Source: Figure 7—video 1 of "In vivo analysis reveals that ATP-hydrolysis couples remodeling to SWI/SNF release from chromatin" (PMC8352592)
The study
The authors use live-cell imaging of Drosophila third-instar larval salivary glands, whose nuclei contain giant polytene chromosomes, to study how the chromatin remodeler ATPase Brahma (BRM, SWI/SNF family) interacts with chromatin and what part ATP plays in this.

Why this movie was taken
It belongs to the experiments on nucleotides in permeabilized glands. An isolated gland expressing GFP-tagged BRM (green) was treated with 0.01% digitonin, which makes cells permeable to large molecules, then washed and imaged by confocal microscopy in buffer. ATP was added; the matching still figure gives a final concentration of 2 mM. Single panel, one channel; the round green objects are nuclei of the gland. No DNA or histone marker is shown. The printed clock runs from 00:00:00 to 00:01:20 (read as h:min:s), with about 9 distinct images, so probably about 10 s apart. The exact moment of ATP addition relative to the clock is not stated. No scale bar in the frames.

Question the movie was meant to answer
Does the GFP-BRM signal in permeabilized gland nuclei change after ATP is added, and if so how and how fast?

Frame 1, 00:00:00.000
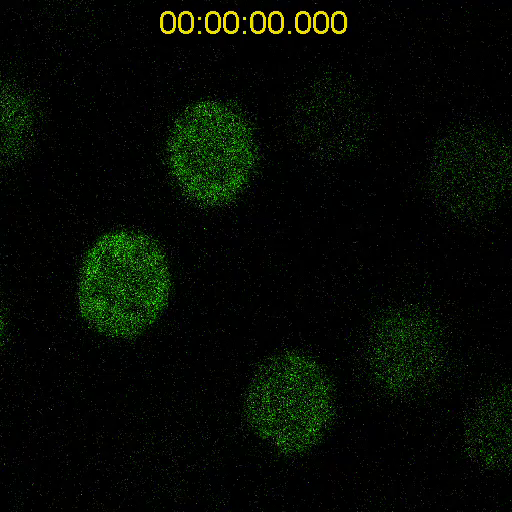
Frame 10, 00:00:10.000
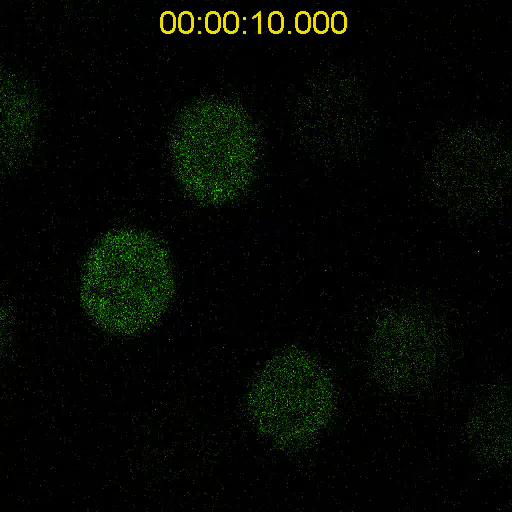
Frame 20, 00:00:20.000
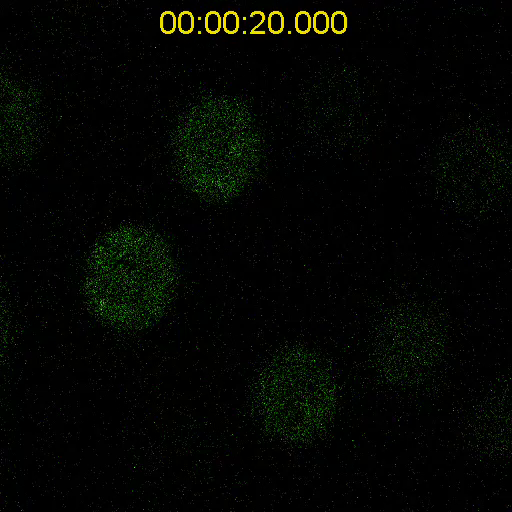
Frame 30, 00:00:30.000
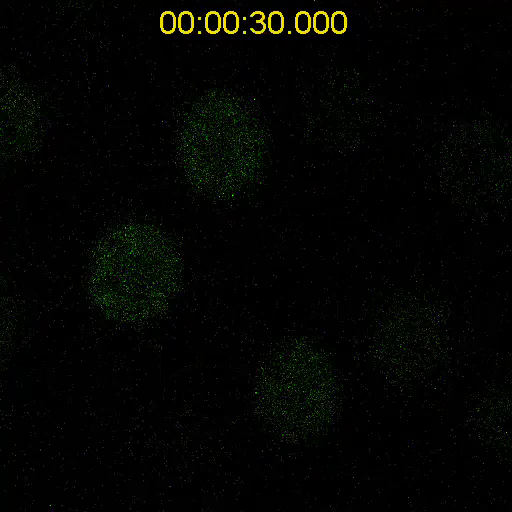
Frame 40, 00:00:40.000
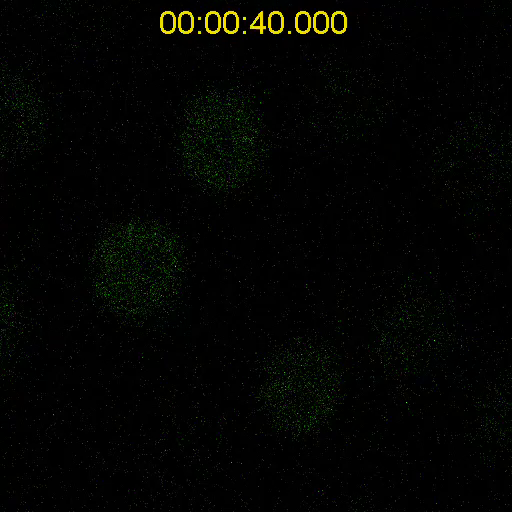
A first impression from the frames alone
Nuclei at different depths lose GFP-BRM in step, at full speed from the first interval, with no wave across the gland. Seen: the clearer nuclei fall to about 66% at 10 s, 43% at 20 s and 8% at 80 s, and the fainter nuclei fade alongside them with no lag. Established: ATP is small and should cross a nucleus within seconds once it reaches the cell. Inference: if ATP is the cause, it was already acting at clock zero, so release from chromatin or exit through the envelope would set the pace rather than ATP delivery. A whole-gland synchronous loss of most of a large chromatin remodeler would be striking, because it would mean the nucleotide state controls most of the nuclear pool. Photobleaching is the main rival, since it also starts at once and is shared; there is no pre-ATP baseline or ATP-free control here.

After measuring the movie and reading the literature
Nuclei lose GFP-BRM together, without delay
In one permeabilized fly salivary gland, 8 of 8 measured nuclei lose about 89-95% of their GFP-tagged BRM signal together within 80 seconds of the clock starting, but this movie alone cannot tell ATP-driven loss from fading under the laser.

What cannot be decided comes first. This movie has no pre-ATP baseline, no ATP-free scan and no test with intermediate scans left out, and the paper has no other movie. It therefore cannot show whether ATP or the laser causes the fade.

What is seen is clear. In one gland, 8 of 8 measured nuclei lose GFP-BRM from the first 10 s interval. Three clear nuclei hold 66-68% at 10 s, 43-44% at 20 s and 9-11% at 80 s; the other five hold 59-71%, 36-45% and 5-9%. None of the five is resolvably late against the clear three. Two run ahead at one time point: F by 3.6+/-1.4 s and H by 4.9+/-1.5 s, so 'in step' is approximate. Images every 10 s cannot reveal a brief spread of ATP. Decay slows later. All nuclei drift together, but none brightens. Clipping of dark pixels may exaggerate the rates, yet it does not explain the faster dim nuclei.

The interpretation is partly supported. If ATP is the cause, it was acting by clock zero, because loss does not accelerate. Support for ATP comes from the paper: at 5 min, 2 mM ATP nearly empties nuclei while ADP and poorly hydrolysed analogues do not (Fig 7E), and K804R BRM is retained (Fig 8D,E). These endpoints do not measure bleaching in this movie. Fig 7C is flat after its bleach under repeated scanning, but small pre-bleach sags are visible there and in Fig 5B. I give ATP-driven loss about 55% and mostly bleaching about 35%.

Which step sets the pace is untested. The first image has weak bands beside Fig 7D, which made me suspect that BRM was already free. A flat simulation agreed. A 3D simulation with strong axial blur did not: hidden bands then give texture of 0.019-0.039, against 0.004-0.039 in the movie. I withdraw that claim and lower the probability of a fade timed by nuclear emptying to 12%.

The source paper already says BRM is immediately released and diffuses out, and Fig 7D shows 3 of 3 nuclei dim at 1 min. Its companion yeast study reports ATPase-dependent dissociation in seconds. What remains is an unplotted, uncontrolled time course from one gland. It is real and ordinary. The useful next test is an ATP-free gland scanned identically, plus glands imaged only before ATP and at 80 s.

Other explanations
1. Photobleaching gives most of this movie's fade (about 35%). For: immediate, shared, depth-independent, slowing loss; small pre-bleach sags in Fig 7C and Fig 5B. Against: Fig 7C is flat for nearly 3 min after the bleach (images every 648 ms by Methods), laser dose for the movie unknown; ATP-specific endpoint loss in Fig 7E. 2. Focus drift as main cause (about 5%). For: coherent drift. Against: 8 of 8 nuclei at different focus fade, none brightens. A z-shift could still account for the faster F and H. 3. Other or mixed causes, including quenching or buffer change on addition (about 5%, untested). Separate question, slow spread of ATP by depth: no resolvably late nucleus among D-H, but a one-second spread cannot be seen. Separate question, weak bands at t=0: either BRM already off its bands, or optical blur hiding bands. A flat-image simulation said blur was insufficient, but adding axial blur reversed this: texture 0.019-0.039 at lateral blur 7 px with axial 10-25 px, or 5 with 25, overlaps the movie's 0.004-0.039 (C remains below it). Not resolved.

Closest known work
Nearest: PMC8352592, the source (text passages and figures opened): same ATP-dependent loss of BRM in permeabilized glands, reported as immediate. Left as new: only a rough time course and the lack of a resolvable delay in 8 nuclei of one gland. PMC8352589 (passages opened): yeast remodelers stay 4-7 s; ATPase-dead mutants twofold or more longer; living yeast, single molecules. PMC1853232 (passages opened): detergent moves EAST-GFP onto polytene chromosomes; salt releases it; ATP release not tested in the parts read. PMC3415455 (passages opened): dMi-2 alters cohesin FRAP in polytene nuclei; no ATP add-back in the parts read. Myohara and Okada 1987 is the cited method; not found by search.

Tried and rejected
1. My first report claimed that even blurred bands would be several-fold stronger than the movie's texture. Axial blur in a 3D simulation removes that gap for the stronger blurs, so the claim is withdrawn. 2. My first report blamed clipping for faster dim nuclei; the clipping simulation does not reproduce it, so withdrawn. 3. Cross-frame texture correlation 0.18-0.55 against rotated nulls 0.14-0.38 (printed part of): unreliable. 4. Late rounding of radial profiles in A, B, C but not D: too noisy and sensitive to centring. 5. Signal outside nuclei does not rise, but dilution would hide released BRM.

